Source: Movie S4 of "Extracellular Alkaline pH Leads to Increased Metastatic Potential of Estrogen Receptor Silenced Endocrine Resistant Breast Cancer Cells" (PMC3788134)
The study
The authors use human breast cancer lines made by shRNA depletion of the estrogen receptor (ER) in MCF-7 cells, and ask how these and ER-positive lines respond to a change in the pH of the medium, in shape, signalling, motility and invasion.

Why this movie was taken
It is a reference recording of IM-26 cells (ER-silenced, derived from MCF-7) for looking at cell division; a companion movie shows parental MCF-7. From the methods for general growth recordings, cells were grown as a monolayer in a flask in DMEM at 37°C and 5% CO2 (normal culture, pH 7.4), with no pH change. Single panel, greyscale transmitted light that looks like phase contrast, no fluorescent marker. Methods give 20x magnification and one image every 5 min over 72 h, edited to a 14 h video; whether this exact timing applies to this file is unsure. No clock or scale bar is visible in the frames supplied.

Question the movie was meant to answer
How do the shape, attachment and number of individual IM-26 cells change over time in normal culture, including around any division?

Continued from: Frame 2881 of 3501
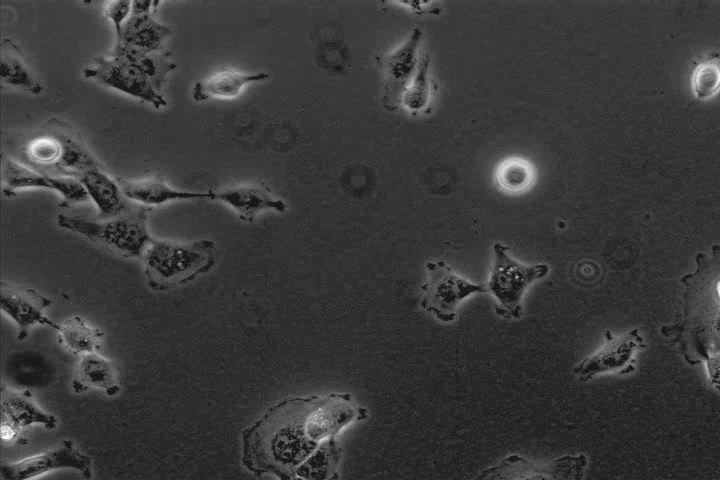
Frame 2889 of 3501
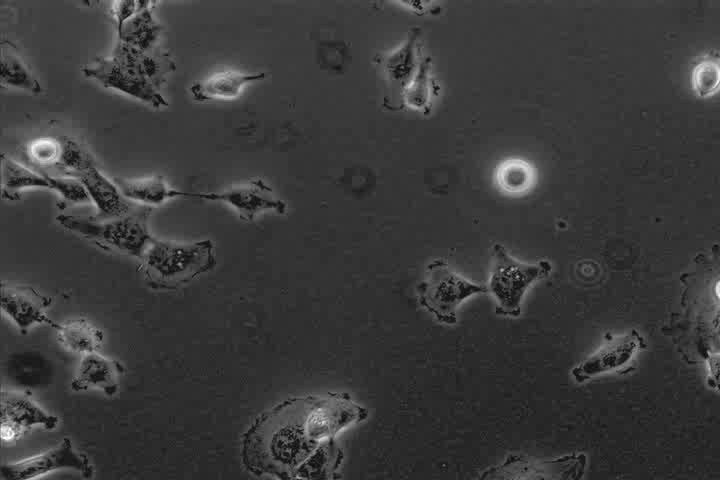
The outer and inner arched sisters are still joined, but the inner one now empties cytoplasm out of the process linking them. Its body had tapered gradually into a thick arm; early in this interval the arm collapses back into a compact, blunt-ended body, leaving a much thinner thread with a small bead at its root. The outer sister hardly moves, so the link probably thins because the inner cell's cortex contracts, rather than because its sister crawls away. Whether the thread is a retained midbody bridge or an adhesive tether remains unresolved.

Elsewhere cells only rework their grips. The lower cell of the small lower-left pair pushes out an extra corner process while keeping its contact, and its flat neighbour above reshapes its ruffled edge, consistent with local actin turnover. The later-spreading daughter of the upper pair appears slightly flatter. The isolated sphere remains unfurrowed, the probable daughter in the upper-left group is still round, and no division completes.

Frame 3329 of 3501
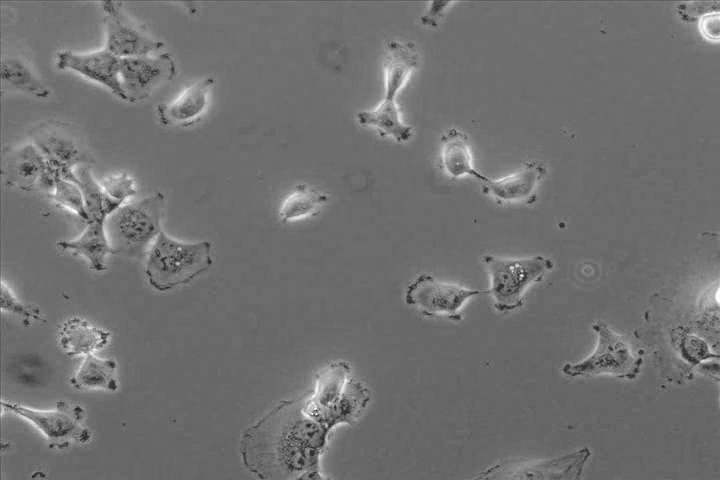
The last isolated sphere divides, so its long rounding was mitotic. It cleaves in the first third of the interval into two bright, touching daughters. One then flattens and ruffles while its sister stays round; soon both lie flat side by side. Next they pull apart, gripping at their outer ends until only a thin tether joins them. Adhesion has probably returned enough for traction to work against the remaining contact or midbody bridge.

The arched sisters finally separate. Their thread, already thinned by the inner cell's contraction, is gone early on. The outer cell crawls alone as a small spindle, repeatedly changing shape, while the inner one merges into the left-hand group.

The small round cell in the upper-left group finally regrips, flattening about two-thirds of the way through without a furrow. As it is probably a daughter of the sphere that arrived there, this looks like very late respreading after mitosis. It had rested against crowded, flat neighbours, which may have kept it off the flask.

The upper pair swings from side by side to end to end, joined at a narrow waist. A bright round cell and smaller bodies at the right edge are too cropped to call a division.

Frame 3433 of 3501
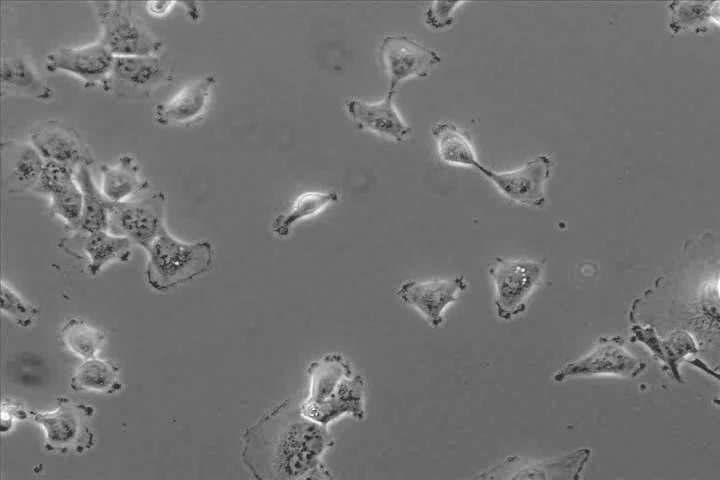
The cells mostly test and rework weak links, and no division completes. In the lower of the two tethered pairs right of centre, the thread detaches early from the right cell. The left cell keeps it briefly as a straight stub, then absorbs it and spreads into a triangle with ruffled corners, one reaching back toward its former partner. Traction probably overcame the last adhesion, freeing membrane and cortex for new protrusions.

The upper pair shows the opposite outcome: as both cells spread, their waist thins to a fine thread by mid-interval, then shortens and thickens without breaking. Tension on a link therefore seems to fluctuate, and thinning alone does not predict separation. In the other tethered pair, the upper cell thickens, respreads, then narrows to a teardrop, yet its link holds.

The small lone spindle lengthens between two grips, its lower end widening into a ruffled foot. The lower-left pair stays joined while its upper cell loses much of its knobby margin. Bright round bodies at the top and left edges are too cropped to judge.

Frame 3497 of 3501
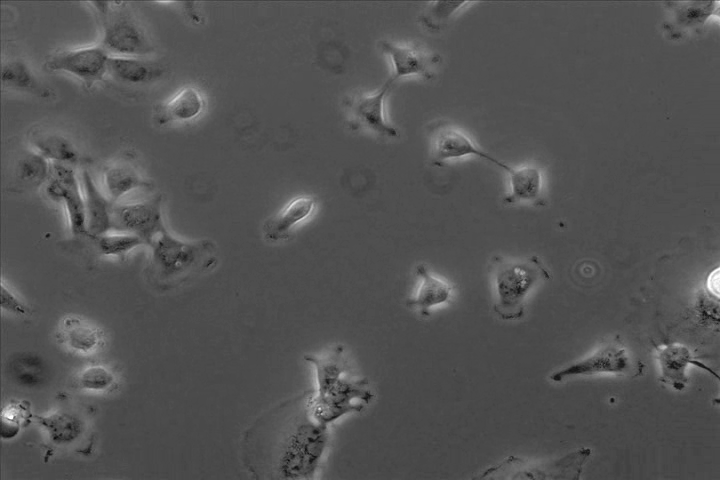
Contraction now outweighs spreading in several cells, and no division completes. The lower of the two tethered pairs right of centre shows it best: its right-hand cell stays spread at first, then draws in to a small, square body, so its link stretches into a longer, finer thread that still holds. The freed triangular cell first narrows to a lens, then shrinks to a compact body with three short points. The lone spindle loses its upper tail only near the end and thickens, keeping its lower foot, and the isolated cell beside the upper-left group rounds up without a furrow. Actomyosin tension is probably pulling on weakened adhesions, as in earlier reversible contractions.

The lower-left pair's waist fades and a clear gap opens as the lower cell shrinks, so they have probably separated. The lowest cell of the left-hand group narrows into a spindle.

Paler margins accompany an overall image change, so less ruffling is unproven. The bright round body at the right edge remains too cropped to interpret.

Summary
IM-26 cells live as loosely joined crawlers whose shape reflects a balance, probably between integrin grip, actin-driven spreading and actomyosin contraction. Real time is uncertain, so I give frames. At frame 1 most cells are flat and ruffled. The first round cell cleaves between frames 145 and 585, and its daughters regrip one after the other. Further spheres cleave by 1321, 1641 and 1977. A right-hand sphere and, apparently, the lower-left sphere follow by 2377, the one beside the crescent cell by 2449, and the last two isolated spheres by 2881 and 3329. Daughters usually respread at different times, then stay joined, swivel or crawl apart on thinning tethers.

Other cells round and respread undivided, notably the upper-right cell (by 585 and again by 2145), so rounding alone does not prove mitosis. Links between cells stretch, break and sometimes pull cells together. At 3497 most cells are attached again, several contracted, in loose pairs and a larger left-hand group.

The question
The movie answers the question clearly for shape and attachment, and partly for number. Individual cells alternate between spread, spindle and compact forms. Before division they become smooth spheres with little visible attachment, cleave into two, and regrip, often one sister first (585, 2377, 2449, 2881, 3329). A sibling ER-silenced line was likewise reported to round before division and then separate, whereas MCF-7 cells stay together (PMC3119661). No cell is clearly seen to die.

Number rises through repeated divisions, from roughly 17 cells in view to about 35. No daughter I could follow divides again, including the first pair, watched for about 3,200 frames. Cells cross the field edges and crowded groups hide boundaries, so this is not a growth rate. Chromosomes and adhesions are unlabelled, cells everywhere change abruptly fast around 2209 to 2245, where time may be skipped, and nothing here shows that ER loss causes the behaviour.

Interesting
First, rounding before cleavage varies widely, from about 250 to 900 frames; one isolated sphere was round by 829 and cleaved near 1745, about a quarter of the movie. In the companion MCF-7 movie it takes about 70 to 160 frames, but daughters also respread several times faster there and the two files seem to be paced differently. This is therefore not yet evidence of slow mitosis in IM-26. Confidence is high for frames, low for any delay. Timestamped H2B imaging of both lines would test it.

Second, the lower-left sphere apparently divided on reaching the upper-left group (about 2227), and one daughter then stayed round until about 3190 although its sister seemed to flatten at once. Reattachment may depend on reaching free flask surface, since this daughter sat against flat neighbours. Confidence is moderate for the division, which rests on two bodies and a smaller radius, and low for the cause. H2B tracking and interference reflection imaging would decide.

Third, that sphere moved about six diameters along its tether (about 2161 to 2215), while sisters often stayed bridged long after cleavage. Tethers may carry force, and some may be late midbodies. Confidence is moderate for force, low for identity. Laser cutting, traction microscopy and labelled midbodies would separate these.

